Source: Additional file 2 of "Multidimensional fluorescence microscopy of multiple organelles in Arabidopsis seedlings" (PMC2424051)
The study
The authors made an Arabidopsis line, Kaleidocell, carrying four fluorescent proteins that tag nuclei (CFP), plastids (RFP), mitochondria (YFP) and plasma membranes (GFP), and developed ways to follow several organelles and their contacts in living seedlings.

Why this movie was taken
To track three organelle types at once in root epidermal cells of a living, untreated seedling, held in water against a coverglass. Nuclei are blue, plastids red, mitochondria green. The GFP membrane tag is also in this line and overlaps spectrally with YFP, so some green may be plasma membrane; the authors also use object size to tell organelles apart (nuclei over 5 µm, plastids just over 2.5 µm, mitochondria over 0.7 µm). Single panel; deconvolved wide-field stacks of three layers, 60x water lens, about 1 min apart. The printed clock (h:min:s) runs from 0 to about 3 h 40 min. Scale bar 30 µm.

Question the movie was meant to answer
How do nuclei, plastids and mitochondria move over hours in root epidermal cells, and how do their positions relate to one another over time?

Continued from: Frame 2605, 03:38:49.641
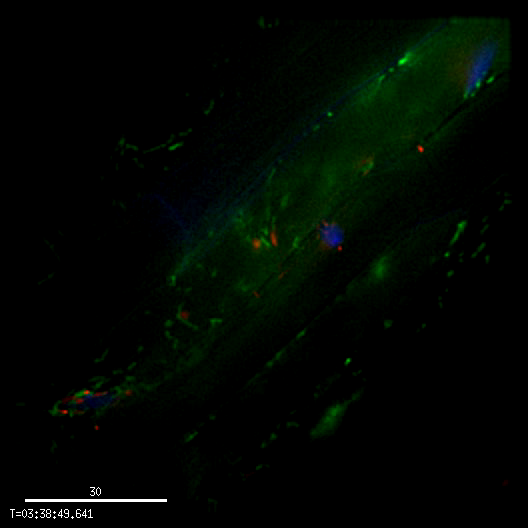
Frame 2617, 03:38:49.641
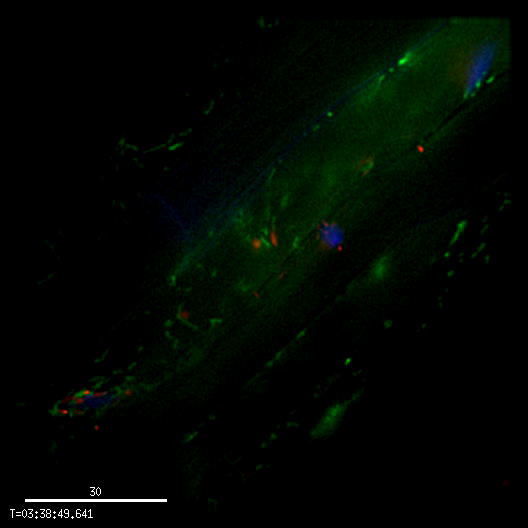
The cells show no change because the printed clock still reads 3 h 38 min 49 s: this is the same time point shown again, so the stillness does not mean that nuclei or mitochondria have stopped.

The repeat does fix the final arrangement. Plastids still ring the round nucleus and line the lower one, the association that has lasted best through both rest and travel. The plastid pair keeps its pocket with short mitochondria between its members, and a single plastid in the same file lies in the angle of a bent mitochondrial signal. The isolated wall plastid has none against it. Given the earlier turnover, these mitochondrial contacts are probably mostly temporary, but one moment cannot separate a brief tether from a chance encounter, and closeness at this resolution does not prove contact. The proposed actin–myosin drive also remains an inference, since neither was labelled or inhibited here.

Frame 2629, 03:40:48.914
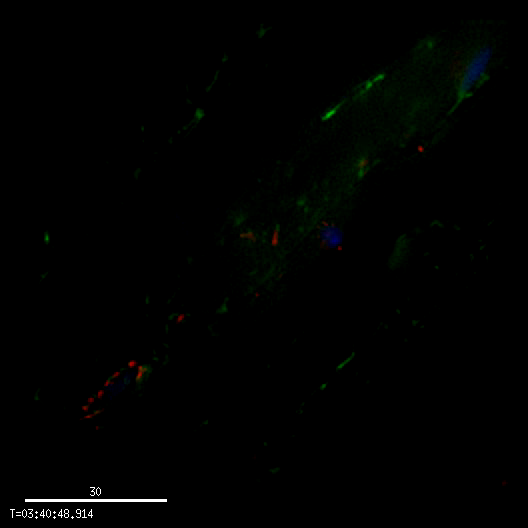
The lower nucleus reverses once more, and its plastids turn with it. It moves inward about 6 µm in 2 min and swings from about 40° off the cell axis to roughly along it. Its scattered plastids become a row of about six along one flank, with another group at the inner end. Turning together fits attachment or a shared cytoplasmic pocket, with the plastids free to slide over the nuclear surface. The plastid just across the side wall still does not move, as expected if it belongs to another cell.

Mitochondria that lined this nucleus shift flanks, then remain mainly at its inner end. In the central file, others form a chain about 16 µm long along the side wall, mostly within the last minute. At the unmoved edge nucleus, a mitochondrial tail grows along the wall toward the isolated plastid, re-entering that lane. The contact that had held at the other wall plastid does not clearly persist: the mitochondrial signal there takes a new shape in each of the last two minutes. The pair also loses the mitochondria between its members.

The round nucleus and its rim plastids stay put. The whole field dims steeply, the brightest mitochondrial signal falling to about half, so fewer visible mitochondria need not mean fewer present.

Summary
In these root epidermal cells the vacuole confines nuclei, plastids and mitochondria to thin cytoplasm, where the three move on different schedules. Two sets of cells are seen: one steady from 1 to 15 min, with nearly still nuclei, and another from 16 min after the view moved. In the second, fixed walls show nuclei migrating along the cell axis in runs, pauses and reversals: about 15 µm from 0:27 to 0:30, 18 µm from 2:41 to 2:45, then a 17 µm retreat by 3:11. One small round nucleus only shifts about 2 µm, near 3:12. Isolated plastids mostly hold within a few micrometres, whereas mitochondria rearrange within a minute (minute-to-minute pattern correlation about 0.35, against about 0.8 for plastids). Plastids beside nuclei usually accompany them, as around the lower nucleus from 2:18 to 3:40. The speed and reversals fit intermittent myosin pulling along actin, known from other Arabidopsis work, but neither was labelled or inhibited here. The cells thus seem to keep plastids near nuclei while redistributing mitochondria through the remaining cytoplasm.

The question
Partly answered. Nuclear movement is the clearest result, because walls serve as references (0:17–0:30, 2:33–3:40). Plastids stay with resting and migrating nuclei through turns and reversals (2:46–3:07, 3:16–3:27, 3:33–3:40), although some lagged temporarily at 3:23. Mitochondria mostly exchange neighbours around stationary plastids (0:18–0:22, and around the plastid pair), yet one contact held for several minutes to 3:38. Some apparent neighbours, including the isolated wall plastid, lie across a wall from the mitochondria, so they show a recurring mitochondrial lane rather than contact. The movie cannot show whether nearness is physical contact, since stacks are thin and focus drifts. One-minute intervals are also too coarse to follow single mitochondria, and some apparent mitochondrial signal may be plasma membrane.

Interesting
First, neighbouring cells differ. The round nucleus barely moves while spindle-shaped ones travel, and its whole file shows no moving mitochondria although both flanking files do. Its plastids hold within a micrometre or two for hours. The cell may be quiescent, dying, of another type such as hair versus non-hair, or deeper or not expressing the marker. The difference is clear, its cause unknown. A viability stain, cell-type and actin markers, myosin XI-i mutants and latrunculin would test it.

Second, plastids may be selectively bound to nuclei. The lower nucleus arrived with plastids at 2:18 and probably took up two more, while another in the same cell, about 5 µm away, stayed behind. Thin extensions suggest stromules, proposed elsewhere to keep plastids in contact with moving nuclei and to anchor on actin around them (PMC5815851). I am moderately confident of association, less of tethering. Fast three-dimensional imaging with a stroma marker, actin disruption and optical tweezers could separate tethering from shared cytoplasm.

Third, the share of mitochondrial signals longer than 2.5 µm rises modestly, from about 21% in the first 100 min to about 28% between 2:51 and 3:25. This could mean fusion under low oxygen: seedlings kept in water under a coverslip for 45 min to 3 h develop elongated, then expanded mitochondria (PMC4585081). It could also be unresolved chains or focus. Confidence is low. Perfused controls and photoconvertible matrix protein would test it.

